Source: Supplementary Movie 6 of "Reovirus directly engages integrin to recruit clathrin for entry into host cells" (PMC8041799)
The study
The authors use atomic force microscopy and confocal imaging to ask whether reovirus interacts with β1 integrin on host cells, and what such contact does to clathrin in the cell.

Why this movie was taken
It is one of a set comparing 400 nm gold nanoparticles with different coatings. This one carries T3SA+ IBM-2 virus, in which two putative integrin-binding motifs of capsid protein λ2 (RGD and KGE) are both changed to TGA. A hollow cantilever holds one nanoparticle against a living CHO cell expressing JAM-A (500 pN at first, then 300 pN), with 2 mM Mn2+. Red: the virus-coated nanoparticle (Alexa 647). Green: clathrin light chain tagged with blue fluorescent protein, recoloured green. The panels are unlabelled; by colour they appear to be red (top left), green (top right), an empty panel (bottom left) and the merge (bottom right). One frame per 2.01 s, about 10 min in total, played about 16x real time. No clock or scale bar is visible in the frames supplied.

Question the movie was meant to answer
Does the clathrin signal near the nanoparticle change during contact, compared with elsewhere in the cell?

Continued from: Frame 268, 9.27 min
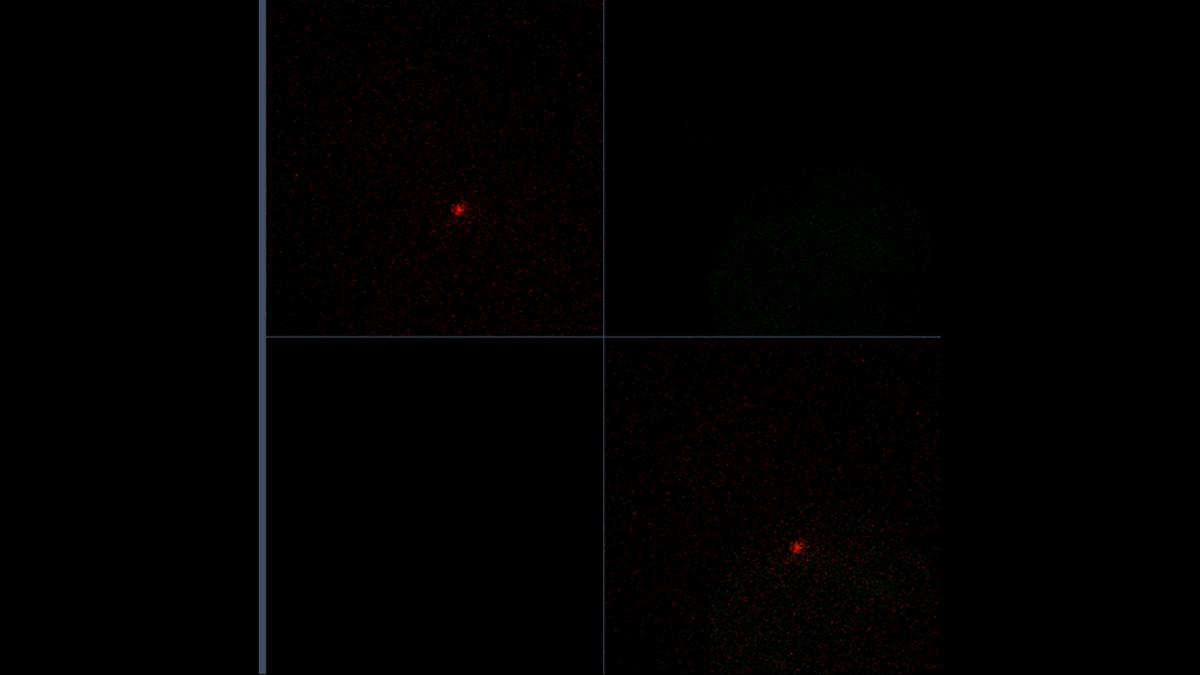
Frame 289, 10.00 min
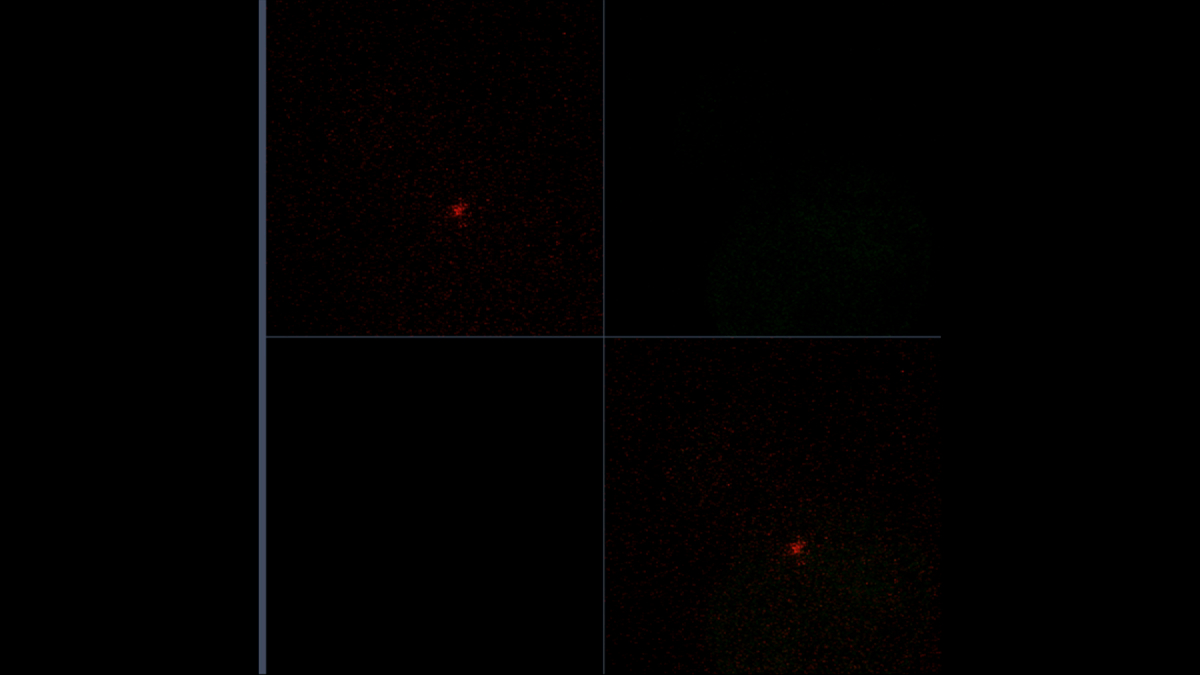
The cell ends the ten-minute recording with no visible clathrin gathering at the mutant virus-coated particle. Over these last 44 seconds, light chain stays just above background and changes little. What remains is mainly the juxtanuclear vesicular cytoplasm, a faint nucleus and a thin rim, with no peak at the Alexa 647 spot. The spot stays in place, and its looser outline at the end is within its usual flicker, so the particle remains held without visible uptake.

The cell's behaviour before it ruptured shows only that pressing a 400 nm object onto the membrane in Mn2+ did not trigger a large clathrin build-up within about half a minute. Whether an intact cell would respond later is not answered here. Repeats in cells that stay sealed are needed before blaming the λ2 change. With RGD and KGE both changed, the movie also cannot say which motif matters, or whether β1 integrin is the receptor involved.

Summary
In reovirus, σ1 binds sialic acid and JAM-A, while λ2 may contact β1 integrin, whose tail could recruit clathrin adaptors. Here the λ2 motifs are mutated, and the CHO cell gathers no visible clathrin at the held particle in ten minutes. The cell does not stay intact, however. At 0 min, light chain fills cytoplasm and nucleus near display saturation, then dims by bleaching as membrane-held patches and a compact spot, probably trans-Golgi or endosomal clathrin, emerge. Over the first half minute the flank beside the nucleus bulges outward. At 0.52 min the plasma membrane ruptures: light chain appears in the medium beside that flank, the flank draws back, and the cytosol drains from there across the cell over about 10 s. The nucleus keeps most of its pool. By 0.87 min the flank has lost about two thirds of its light chain relative to the nucleus, and the cloud is gone. From about 1.2 min nucleus and flank fade in step, mostly by bleaching. Clathrin on the rim, juxtanuclear patch and puncta survives, and juxtanuclear cytoplasm matches the nucleus by the end. The Alexa 647 spot stays in place throughout, with no visible uptake.

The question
The movie answers only partly. Clathrin signal near the particle falls during contact, as it does elsewhere, and never forms a local peak. A slow late rise relative to the nucleus is shared by other juxtanuclear cytoplasm. Frames from about 0.24 to 0.49 min are the cleanest evidence, because saturation has eased and the cell is still intact. In the wild-type movie the gain at the particle becomes clear only from about 0.65 min, and local signal roughly doubles over its surroundings by about 2.5 min, so this cell burst before that comparison begins. Its later silence could reflect the missing λ2 motifs or the lost cytosol. The neighbouring patch is visible from the start, so it is not recruitment. Attributing the result to λ2 needs mutant particles on cells that stay sealed, with bleaching-corrected local-to-distant ratios.

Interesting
1. The rupture separates soluble from bound clathrin. Cytosolic light chain leaves within seconds, nuclear light chain stays for minutes, and membrane structures remain. Rupture is high confidence; its cause (pressing, a burst bleb or light damage) and resealing are guesses. Test with a membrane-impermeant dye, force records, and the same illumination without a cantilever.

2. The nucleus holds abundant light chain and outshines cytoplasm after the leak. This could be free overexpressed fusion with slow nuclear exchange, or cleaved fluorescent protein. Test by immunoblot, nuclear FRAP and endogenous tagging.

3. Far-red haze in the juxtanuclear cytoplasm largely spares the nucleus, fades by about 4 min and shows no abrupt loss at the rupture, so it is probably on organelles rather than free dye. It could be autofluorescence or virus taken up before recording. Test with cells without particles, unlabelled virus and spectral imaging.

